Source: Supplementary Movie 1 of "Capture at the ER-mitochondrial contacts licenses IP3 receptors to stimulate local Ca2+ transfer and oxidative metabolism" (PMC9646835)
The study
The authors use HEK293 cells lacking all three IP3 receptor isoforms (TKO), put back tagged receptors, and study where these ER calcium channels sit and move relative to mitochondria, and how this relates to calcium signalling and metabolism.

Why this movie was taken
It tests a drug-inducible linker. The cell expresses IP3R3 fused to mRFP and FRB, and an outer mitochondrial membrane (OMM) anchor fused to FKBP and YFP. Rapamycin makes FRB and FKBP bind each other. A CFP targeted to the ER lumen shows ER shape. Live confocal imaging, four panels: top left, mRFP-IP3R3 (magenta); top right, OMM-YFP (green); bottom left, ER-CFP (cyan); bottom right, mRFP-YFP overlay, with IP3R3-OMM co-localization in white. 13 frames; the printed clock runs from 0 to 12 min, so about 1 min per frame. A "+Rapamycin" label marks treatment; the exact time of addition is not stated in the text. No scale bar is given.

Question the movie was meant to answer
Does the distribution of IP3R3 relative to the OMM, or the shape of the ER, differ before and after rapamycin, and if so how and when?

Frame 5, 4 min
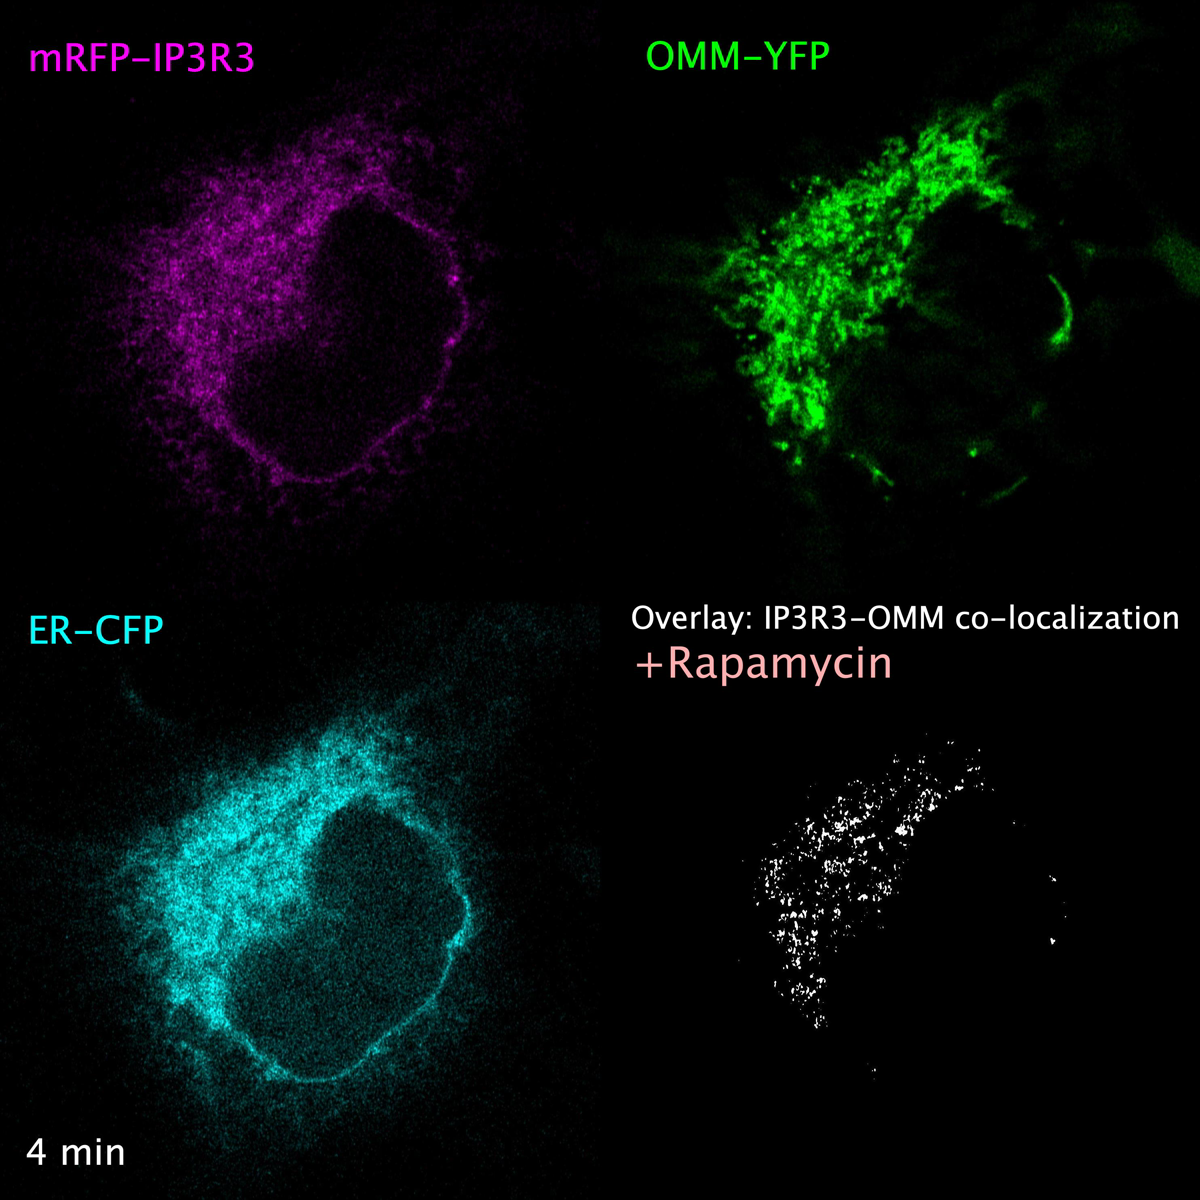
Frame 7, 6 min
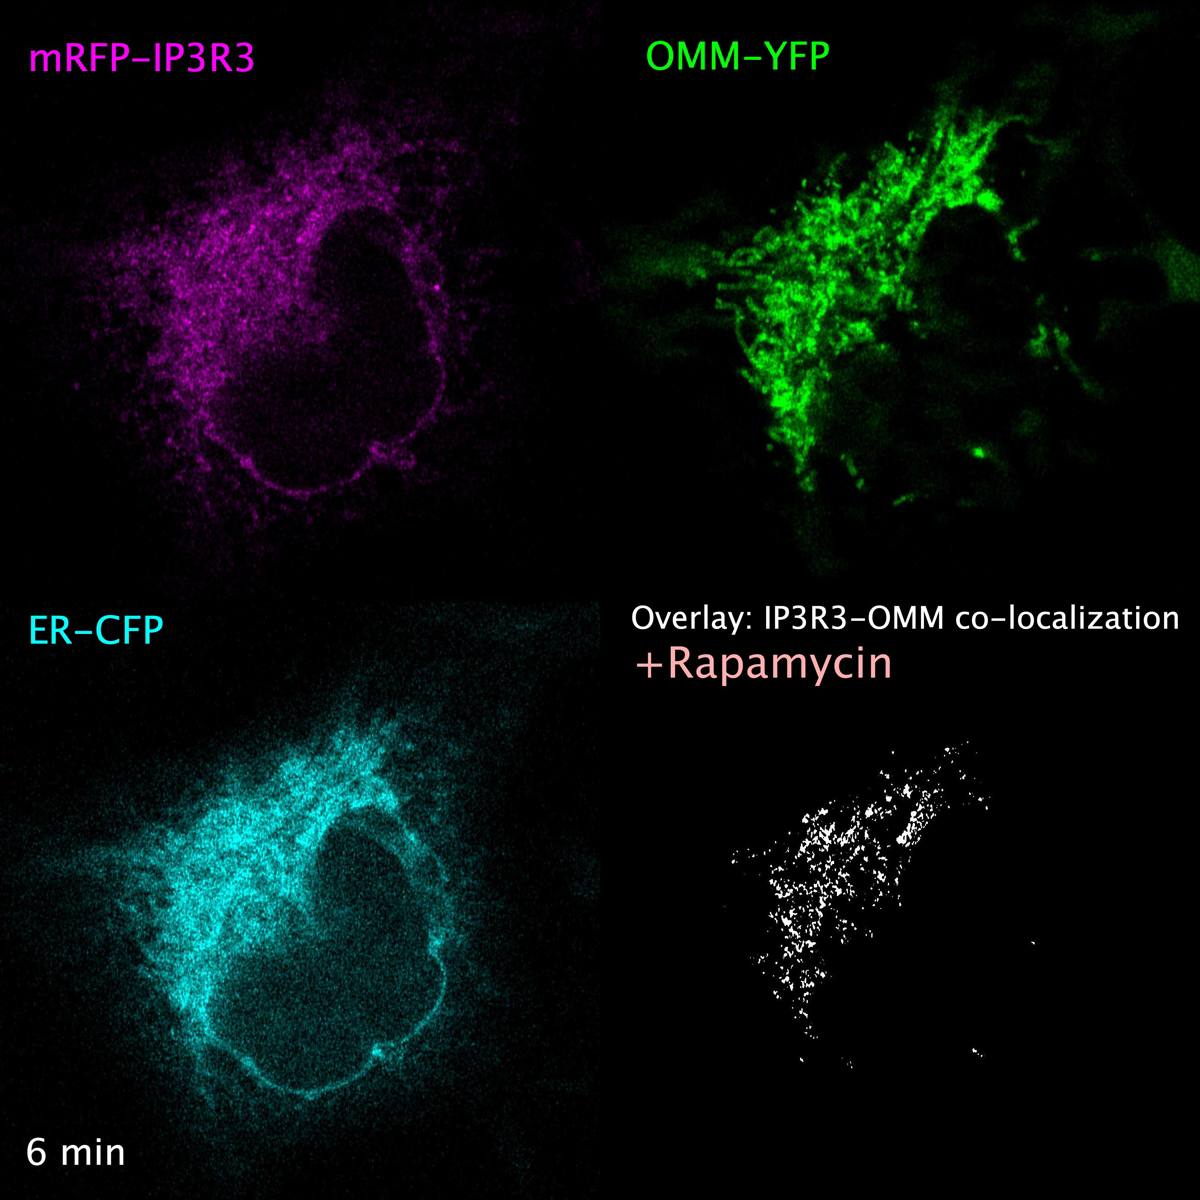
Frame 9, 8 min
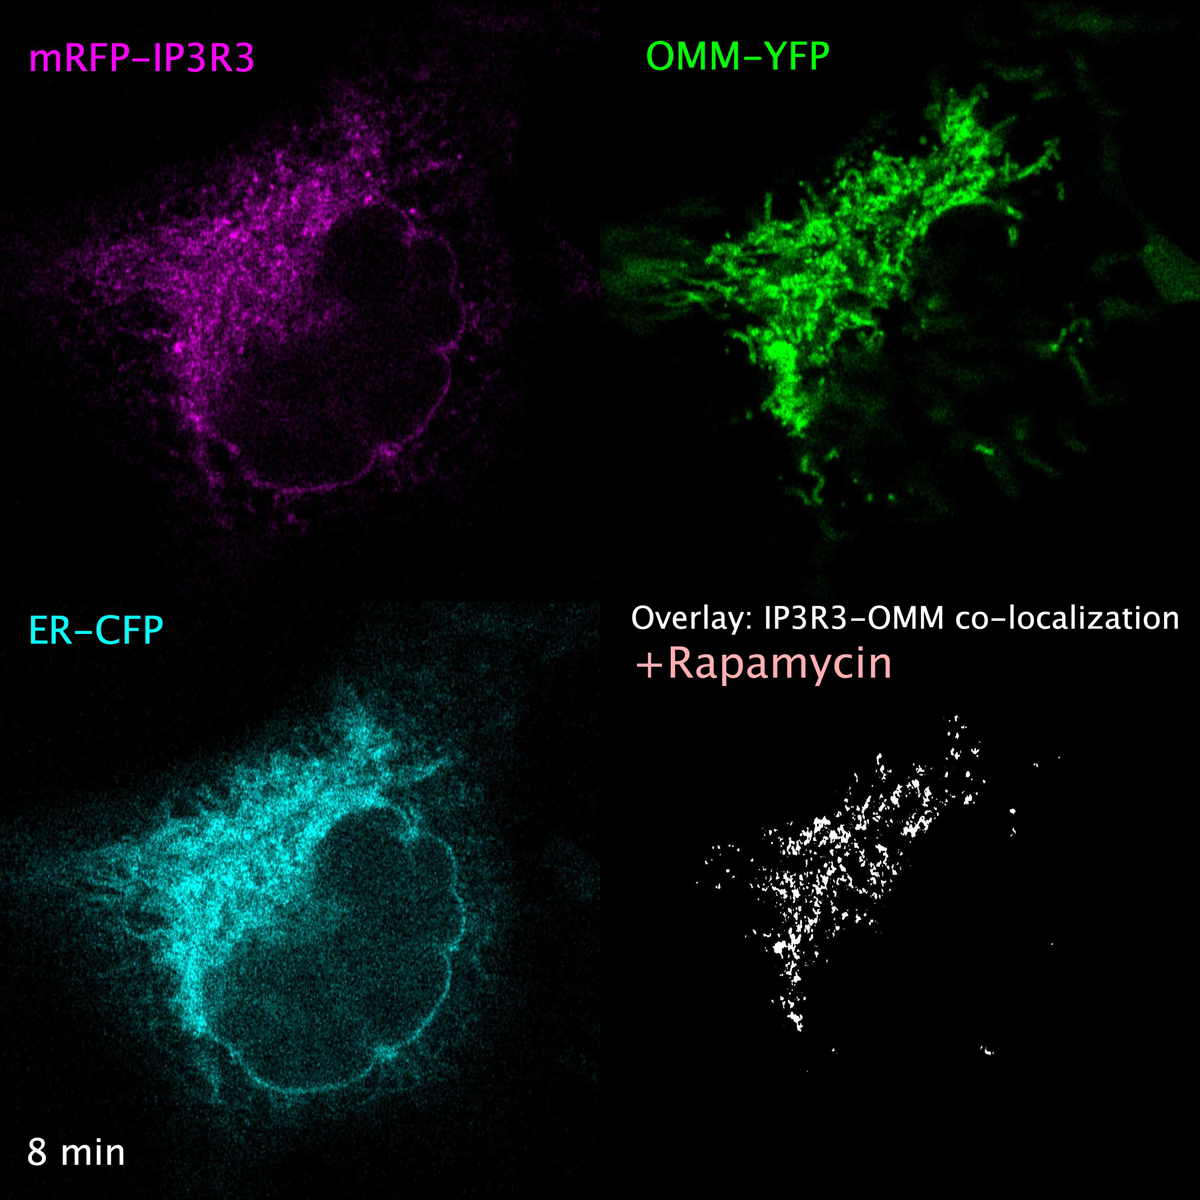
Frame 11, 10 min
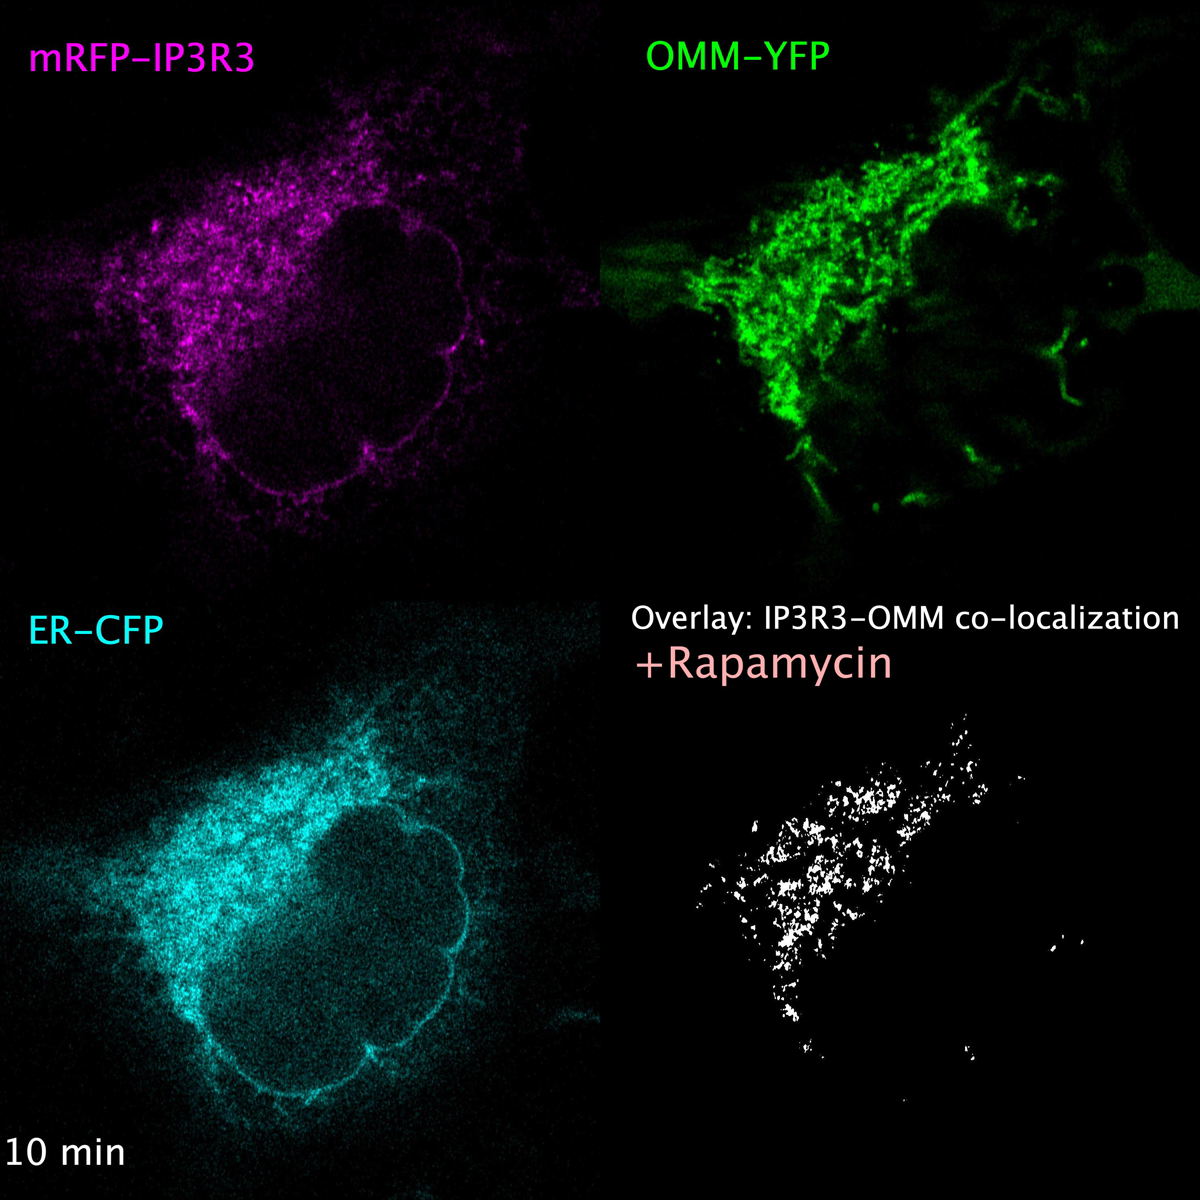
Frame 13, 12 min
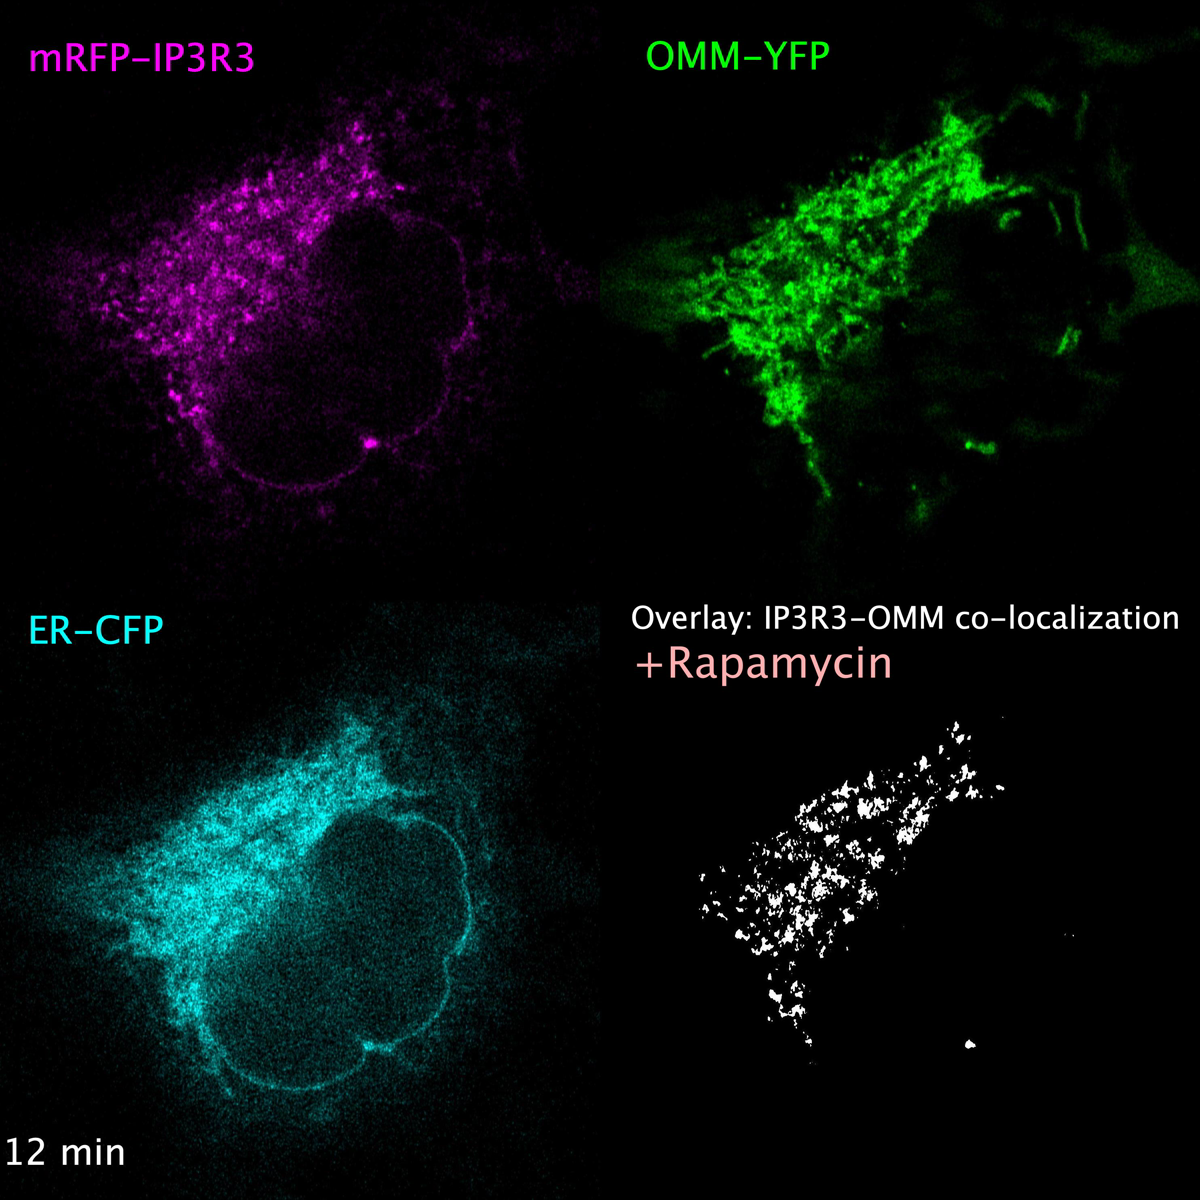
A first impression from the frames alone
A contact site seems to wait for minutes, then fills with IP3R3 abruptly. Seen: a small IP3R3-OMM overlap stays at this notch from about 6 min. Until 10 min the receptor there does not gain on ER-CFP. At 11 min it condenses, and by 12 min it is the brightest compact IP3R3 spot in the cell, nearly twice its 10 min value by the earlier notes, while ER-CFP is unchanged. The site is isolated, so crowding cannot explain it. Established: an IP3 receptor is a tetramer, so a fusion tetramer should carry several FRB tags and could be bound by several OMM anchors. Inference: the delay and late jump look more like nucleated growth of a cluster than steady one-by-one trapping. The first few bridges may hold the membranes close, and later channels then bind with high avidity. Alternatives are that the mitochondrion came within linker reach only at 11 min, that an existing receptor cluster arrived whole, or that the spot rotated into focus.

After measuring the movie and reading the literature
Calcium-channel spot builds early, then sharpens late
At one place in one cell where a small mitochondrion sits beside the nucleus, drug-linked calcium channels began to build up within a few minutes rather than waiting, paused for some minutes, and then made a compact bright spot whose late extra gain rests on a single frame.

A small mitochondrion lies against the lower nuclear envelope, and the first reader thought that IP3 receptors waited there for minutes and then flooded in. This concerns one site in one cell, and no second movie exists. The tests that could establish a mechanism (fast z-stacks, bleaching the spot, a monomeric FRB control, no rapamycin) cannot be run on it.

The spot is real. At clock 11 and 12 it is the strongest compact mRFP peak in the cell; its core doubles from 10 to 12 min, from 98 to 192, with ER-CFP nearly unchanged.

The wait is not as described. The mitochondrion is there from clock 1, overlap begins at 5 min, and mRFP/CFP in an 8-px disc averages 0.57 at 1-4 min, 0.65 at 5-6 and 0.91 at 7-10. A site that stays flat until 10 min fits worse than an early ramp in 9 of 9 series.

Part of the reader's point survives. Between 7 and 10 min mRFP itself is level, and the large-disc ratio rises partly because CFP falls. A jump at 12 min improves the fit in most series, and a two-step rise is best in a minority. The event at 11 min is mostly compaction, in all three channels with no added mRFP. Only 12 min shows a gain, 1.65 against 1.17 expected in the large disc, but under 2 SD in the small one. If the whole mitochondrion is counted there is no jump, because its far lobe is poor in mRFP.

I tested whether other isolated mitochondria do the same. They do not: 3-8 objects per frame keep a median ratio of 0.57-0.90 with no trend. The brighter spots elsewhere, mostly in the perinuclear mass, do strengthen through 12 min. So the claim covers this notch only. Fig. 3C seems to show two further envelope dots, which the movie does not let me follow.

The paper's ten-cell mean leaves baseline at about 4 min and climbs smoothly; the authors call it capture of mobile receptors. Figs 4, S3 and S4 add no site kinetics. Their FRAP, about 60% in a minute, means supply could fill a small site between frames (inference).

My reading, at about 60%, is diffusion-capture at one long-lived contact, sharpened late partly by geometry. Nucleated growth stays possible, at about 12%. Beyond the source paper, the nearest opened work describes mobile and immobile IP3R puncta (PMC5686115). What is left as new is one unreplicated time course.

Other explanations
1. Nucleated, avidity-driven growth. FOR: plateau at 7-10 and excess at 12; site specificity; compact spots above DoG 80 go 5, 11, 20 at clock 10-12. AGAINST: early gain; the excess is one frame at one site; threshold counts accelerate under smooth growth. About 12%.
2. Contact area or reach increased only late. FOR: the mitochondrion reshapes at 10-12. AGAINST: adjacent since clock 1, gain already begun. About 10%.
3. A receptor patch slid in. FOR: IP3R puncta move, and an immobile punctum can brighten stepwise as a mobile one passes (PMC5686115). AGAINST: no arriving patch is seen, but 1-min sampling would miss it. About 10%.
4. Pure focus or rotation. FOR: all channels narrow at 11, new YFP lobe at 12. AGAINST: CFP does not rise at 12; envelope width stays 6-7 px, though height drifts down 67, 64, 58. About 8% alone; a likely contributor.
5. Bleed-through or gain change: rejected.

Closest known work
NEAREST: PMC9646835 (source, opened): same construct and capture, averaged over all mitochondria of ten cells. Left as new: only the time course of one envelope site (early gain, pause, late compaction), n = 1.
PMC5686115 (passages opened): mobile and immobile IP3R1 puncta and stepwise brightening; differs in isoform, no linker, cell periphery.
PMC10638097 (passages opened): an OMM-ER linker enlarges contacts; not a receptor linker, no time course in passages read.
PMC10923651 (passages opened): mitochondrion-nuclear envelope contacts in Toxoplasma, citing yeast and human cases; no IP3R.
PMC6700175, PMC8302619 (abstract openings only). My 9 searches found no paper on nucleated IP3R filling of an inducible contact; that is a limited search.

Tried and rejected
Strict delay-then-jump: worse than an early ramp in 9 of 9 series. My own earlier statement that the site is 'not on its own clock': narrowed, because only spots in the whole-cell ranking rise, whereas other isolated mitochondria do not gain (a check against). Bleed-through and gain change. Panel misregistration: mRFP-CFP within 1 px; mRFP-YFP 0-1 px at clock 6 and 12, but 2-3 px at clock 0. YFP-mask averaging at the notch: mask area swings 58-233 px and its ratio gave 0.74 at clock 12, below clock 11 at 1.02, because the mRFP-poor distal lobe enters the mask; the object-centred 8-px disc gave 0.82 at 12 for the same reason. Both go against a clear rise at 12 if the whole mitochondrion is counted. Envelope discs vary by 0.36-0.9 of their mean, so no significance is claimed from them. BIC values assume independent equal errors on 12 points, so they rank models only. A check was empty and a check cut short; rerun in checks.

